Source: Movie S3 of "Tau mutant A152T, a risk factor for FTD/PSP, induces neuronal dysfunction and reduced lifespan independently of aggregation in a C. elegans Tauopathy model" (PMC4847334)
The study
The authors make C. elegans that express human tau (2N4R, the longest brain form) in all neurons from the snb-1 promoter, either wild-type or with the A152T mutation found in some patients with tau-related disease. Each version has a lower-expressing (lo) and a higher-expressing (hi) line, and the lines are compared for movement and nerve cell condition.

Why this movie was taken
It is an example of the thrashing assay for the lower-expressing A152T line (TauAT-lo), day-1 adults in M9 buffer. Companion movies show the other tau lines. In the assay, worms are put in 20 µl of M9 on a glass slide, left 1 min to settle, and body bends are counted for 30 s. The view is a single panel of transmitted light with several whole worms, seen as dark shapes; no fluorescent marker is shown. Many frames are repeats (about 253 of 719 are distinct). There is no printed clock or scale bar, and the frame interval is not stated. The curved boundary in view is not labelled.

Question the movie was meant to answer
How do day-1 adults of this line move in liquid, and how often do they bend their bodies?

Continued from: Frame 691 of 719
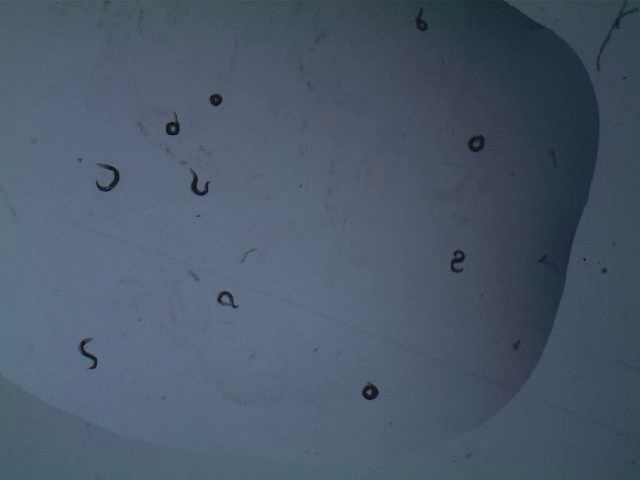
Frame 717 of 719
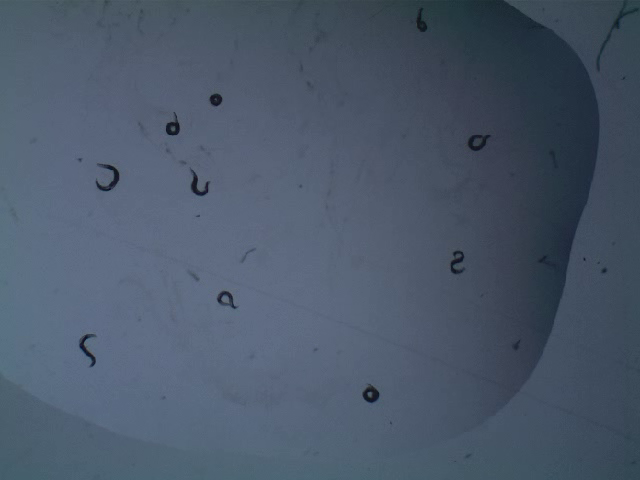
The worms end the recording as they spent it, shifting bends slowly and locally without starting a swimming stroke. The looped worm near the drop's right edge gradually pushes one end outward, most clearly in the second half of the interval, while its loop stays closed. Tone is probably falling in that end while motor neurons keep exciting the muscle elsewhere; recoil of the cuticle could do the straightening. The lower-left worm opens the hook at the end away from the drop's edge, mainly early on, as its newer curve spreads past mid-body and its older bend shrinks toward the other end. It is thus part-way through a second, very slow change of side. The rest essentially hold their postures.

If the movie lasts 30 s, this is about 1.1 s, enough for two healthy bends. Over the whole recording, some worms changed sides, slowly or in part, but none showed sustained alternation, so the thrashing count should be very low. Repeated contraction and release argue against complete paralysis and fit poor neuronal timing. Without control worms in this movie, that defect cannot be attributed to A152T tau, and muscle weakness could still contribute.

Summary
Swimming in *C. elegans* needs cholinergic motor neurons to contract body-wall muscle on one side while GABAergic neurons relax the other, with the sides swapping about twice a second in healthy worms. Here A152T tau is expressed in neurons, and the ten worms do not sustain that rhythm. They begin mostly coiled (frame 1), and the hooked worm and several rings hardly change to the end. Others tighten and loosen slowly. The compact ring unrolls and recloses (frames 161–287), and the lower-left worm repeatedly closes and opens its loop on one side (363–613), about 2 s apart at its fastest if the movie lasts 30 s.

Bends do change side and travel along the body, but very slowly. The lower-left worm replaces its starting coil with an opposite arch over about 8 s (105–287) and begins to reverse again at the end (613–717). The worm beside the hook goes from a C through a straighter shape to an opposite C (241, 423, 561). The worm near the drop's right edge passes a counter-curve from one end to near mid-body in about 5 s (397–511), and the looped worm between the hook and the lower ring shifts its main bend to the other end and side over more than 10 s (287–613). Several of the new bends then persist for seconds. Muscle can contract and relax on both sides, so slow neuronal timing is the likeliest explanation, though weakness may contribute.

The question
The movie answers the question partly. These worms move by slow coiling, uncoiling and creeping bends, rather than by thrashing. I saw no sustained left–right alternation in any worm. Four made slow changes of their main bend from one side to the other, and the rest made none that could be seen. Full bends are therefore about none to two per worm, where healthy worms would make dozens in 30 s. Frames 1, 241, 287, 423, 561 and 717 show this. An exact rate is not available, because the frame interval is unstated, tilting hides some bends, and counting rules matter.

The companion recordings give a comparison. Over 12 file frames (about 0.5 s if each lasts 30 s) a typical worm here changes about 16% of its outline, against 77% in the lower-expressing wild-type tau line, 55% in the higher-expressing wild-type line and 17% in the higher-expressing A152T line. Worms of the lower wild-type line also pass through closed coils, but leave them and bend the other way within about a second. The lasting posture, more than coiling itself, therefore separates the lines. This fits an added harm from A152T, but it is one recording per line, with no tau levels and no non-transgenic worms, so it cannot prove the cause.

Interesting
1. Four worms moved a bend across sides or along the body over seconds (105–287, 241–561, 397–511, 287–613). Different regions reversed at different times, so simple rolling is unlikely. This argues against fixed loss of innervation to one side and suggests that bends are handed on and ended too slowly. Impaired GABA transmission lowers swimming frequency in other work [PMC7986531], and coiling is often seen with abnormal cholinergic signalling [PMC10163325], so either could contribute. Use the vulva to score dorsal and ventral bends, and image calcium in muscle on both sides.

2. Some loops spring open faster than they close (287–337, 423–469). Bending is also slower than straightening in normally undulating worms [PMC8560089], so this asymmetry may be a normal feature that survives. What looks abnormal is the pause before the opposite bend. The cause is a guess. Compare optogenetic silencing of cholinergic neurons with activation of GABAergic neurons, and measure opening speed and the delay to the next bend.

3. Activity differs greatly between worms of the same line: the hook barely changes while the lower-left worm cycles. Neuronal damage, tau level or arousal may vary. The difference is clear, but the cause is uncertain. Track individuals over longer periods, test their response to touch or blue light, then measure tau and neuron condition in each.

